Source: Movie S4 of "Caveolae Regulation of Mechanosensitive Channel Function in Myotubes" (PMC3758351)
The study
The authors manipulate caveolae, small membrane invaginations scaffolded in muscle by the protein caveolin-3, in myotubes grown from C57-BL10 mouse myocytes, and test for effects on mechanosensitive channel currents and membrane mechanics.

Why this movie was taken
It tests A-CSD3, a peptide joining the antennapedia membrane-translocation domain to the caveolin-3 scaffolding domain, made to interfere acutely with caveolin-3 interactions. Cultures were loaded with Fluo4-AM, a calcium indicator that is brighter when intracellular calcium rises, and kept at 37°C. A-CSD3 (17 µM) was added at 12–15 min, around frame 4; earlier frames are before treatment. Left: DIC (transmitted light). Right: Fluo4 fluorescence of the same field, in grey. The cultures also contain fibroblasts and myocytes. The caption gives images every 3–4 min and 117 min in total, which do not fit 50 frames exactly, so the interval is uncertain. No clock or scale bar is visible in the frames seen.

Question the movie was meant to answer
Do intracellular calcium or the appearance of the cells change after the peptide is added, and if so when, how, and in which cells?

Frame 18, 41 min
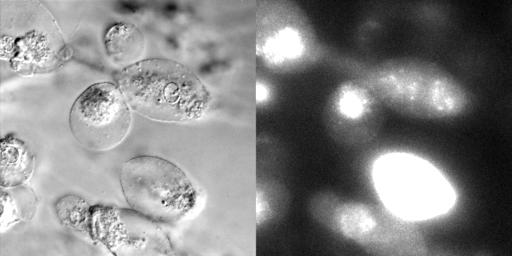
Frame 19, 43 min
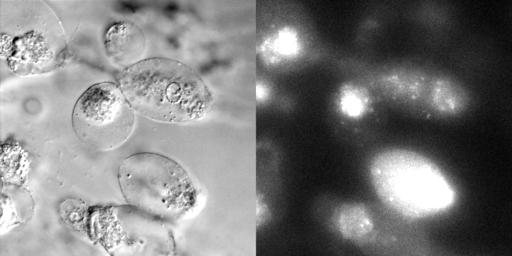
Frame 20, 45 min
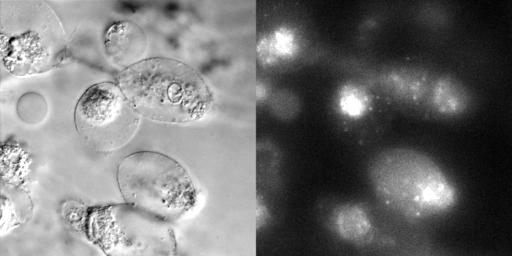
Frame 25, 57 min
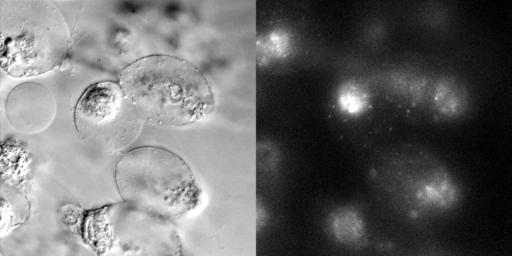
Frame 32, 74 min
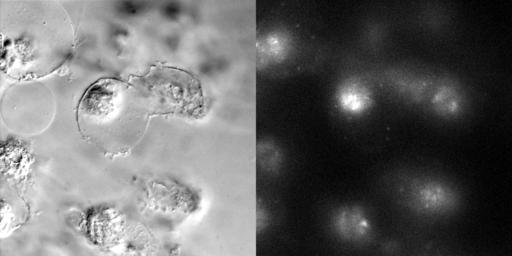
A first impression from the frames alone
An organelle-free sphere expands far beyond what a bilayer can stretch, so it must draw on a membrane reserve. Seen: the sphere widens by about 60% from 45 to 57 min, fast then slowing, with a smooth rim and no visible organelles, while its Fluo4 falls to near background. Known: a lipid bilayer tolerates only a few percent of area strain before rupture. If the sphere is round, its area rises roughly 2.5-fold, so membrane must be added. Inference: lipid flows in from a parent cell through a neck, or from unfolded caveolae, other folds or fused vesicles. This bears on the study's own idea that caveolae are a membrane reserve, and the sphere offers a clean readout of it.

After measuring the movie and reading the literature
Dying muscle cell inflates a clear membrane balloon
In one culture treated with a caveolin-3 peptide, one clear, empty-looking membrane balloon at least doubled its apparent surface area in about 12 minutes, a behaviour the paper's own movie legend describes in general, and an ordinary muscle cell's visible surface could be enough to build it.

The cause of the growth and the source of the membrane cannot be tested in this movie: there is no z-stack, membrane dye or caveolin label, and the presumed parent lies at the image edge. What can be tested is whether one sphere grows. It does.

Muscle cells exposed to the caveolin-3 scaffolding peptide brighten with calcium, contract and shed clear blebs. The flagged sphere is absent in frames 16-18, small and blurred in frame 19, and sharp and round from frame 20. Its radius rises from 16.3 to 25.0 px by frame 25 on a whole-rim fit, or from 18.5 to 26.6 px using only its clearest arc. Treated as a sphere, its area grows 2.1-2.3-fold in about 12 minutes, and 3.0-4.0-fold by frame 50. Rim sharpness is steady and the rest of the field does not refocus. Against smooth continued growth, the free right edge stalls in frames 25-32, so part of the slow phase may be flattening or sliding.

A bright object on the left edge fades with the sphere. I infer that it is the parent; no neck is seen. Fluo4 in the sphere falls about 18-fold by frame 25, more than dilution allows. Leakage is likely, though lower calcium could contribute. About seven other cells or myotube ends in this field bear clear blebs by eye; I traced growth in two. Three blebs later collapse. The one MβCD movie opened shows no matching sphere, but does show some clear swelling, so it is a weak control.

The reader's physical argument holds if the object is near-spherical: stretch gives only 3-4%, so membrane must be added. A special reserve does not follow. Even the largest sphere needs only the smooth side of about 177 px of a 24 px-wide myotube, less than the length in view. Caveolae are not favoured by the paper's own data either: Cav3 is largely excluded from bleb-derived patch membrane. Still, a reserve is not excluded.

The authors already report large released spheres and conclude that sarcolemma and t-tubule membrane exceeds the visible surface. Membrane reserves in swelling heart muscle cells are also established. What remains is a size curve for one bleb and an uncertain hint of enlargement after dye loss. Observation confirmed, interpretation partly supported, finding already in the source paper.

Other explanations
Probabilities below are not exclusive; several are contributors.
1. Refocus or passage of a constant-size object through focus: about 4% for frames 20-25. For: blurred frame 19, no z-stack. Against: steady rim width, most other regions keep their correlation, decelerating growth.
2. Dome or flattening, so area is overestimated: about 20% overall, higher for the slow phase after frame 25, where the free right edge stalls and growth depends on direction. Against it for the fast phase: projected area itself rises at least 2.1-fold.
3. Caveolae as main membrane source: about 10%. For: peptide target, known reserve in cardiac muscle. Against: Cav3 largely excluded from patch bleb membrane, authors suggest caveolae may give less lipid, and MβCD cells did not release significant membrane. No Cav3 label in this movie.
4. T-tubules, exocytosis or Ca-opened internal reserves: about 25% as a contributor; the authors favour sarcolemma plus t-tubule excess. Untested here.
5. Sealed free vesicle: under 5%. No neck is resolved, but it could not gain this area without fusion, and it co-fades with a left-edge neighbour.

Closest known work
Nearest: PMC3758351 (source, opened in part). Same movie and same excess-membrane conclusion; differs only in having no size curve for a bleb. Left as new: that curve, and a tentative hint of enlargement after dye loss.
PMC2788708 (opened in passages): caveolae as membrane reserve in swelling ventricular myocytes, 24% apparent area gain before lysis, citing 360% for other cell types; differs in hypotonic whole-cell swelling. 
PMC8371123 (opened in passages): Ca and TMEM16F/dynamin open large surface reserves; bilayer limit 4%; other cells and methods. 
PMC10831942 (opened in passages): caveolae disassemble near wounds in C2C12 and zebrafish muscle; no giant blebs in the passages read. 
PMC13213987 and PMC3513597 (search abstracts only): invaginations at expanding bleb bases; oncosis with sodium influx and blebbing.

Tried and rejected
Whole-field refocus at frames 18-19: not supported. Coarse grid circle search: circles off-centre early, replaced by rim fits; it scored about 5 in frames 16-18 against 13-15 in frames 19-23, a negative control. Oblique chords after frame 30: unreliable. Dye dilution alone: too small. Whole-rim area of x4.0 by frame 50: narrowed to x3.0-4.0 after the arc-only fit. 'No blebs in MβCD': withdrawn after a second look at Movie S5. Fluo4 in the lower-right cell and middle myotube does not reach background by frame 30 (49 and 74 against 11), so neither tests growth after dye loss.

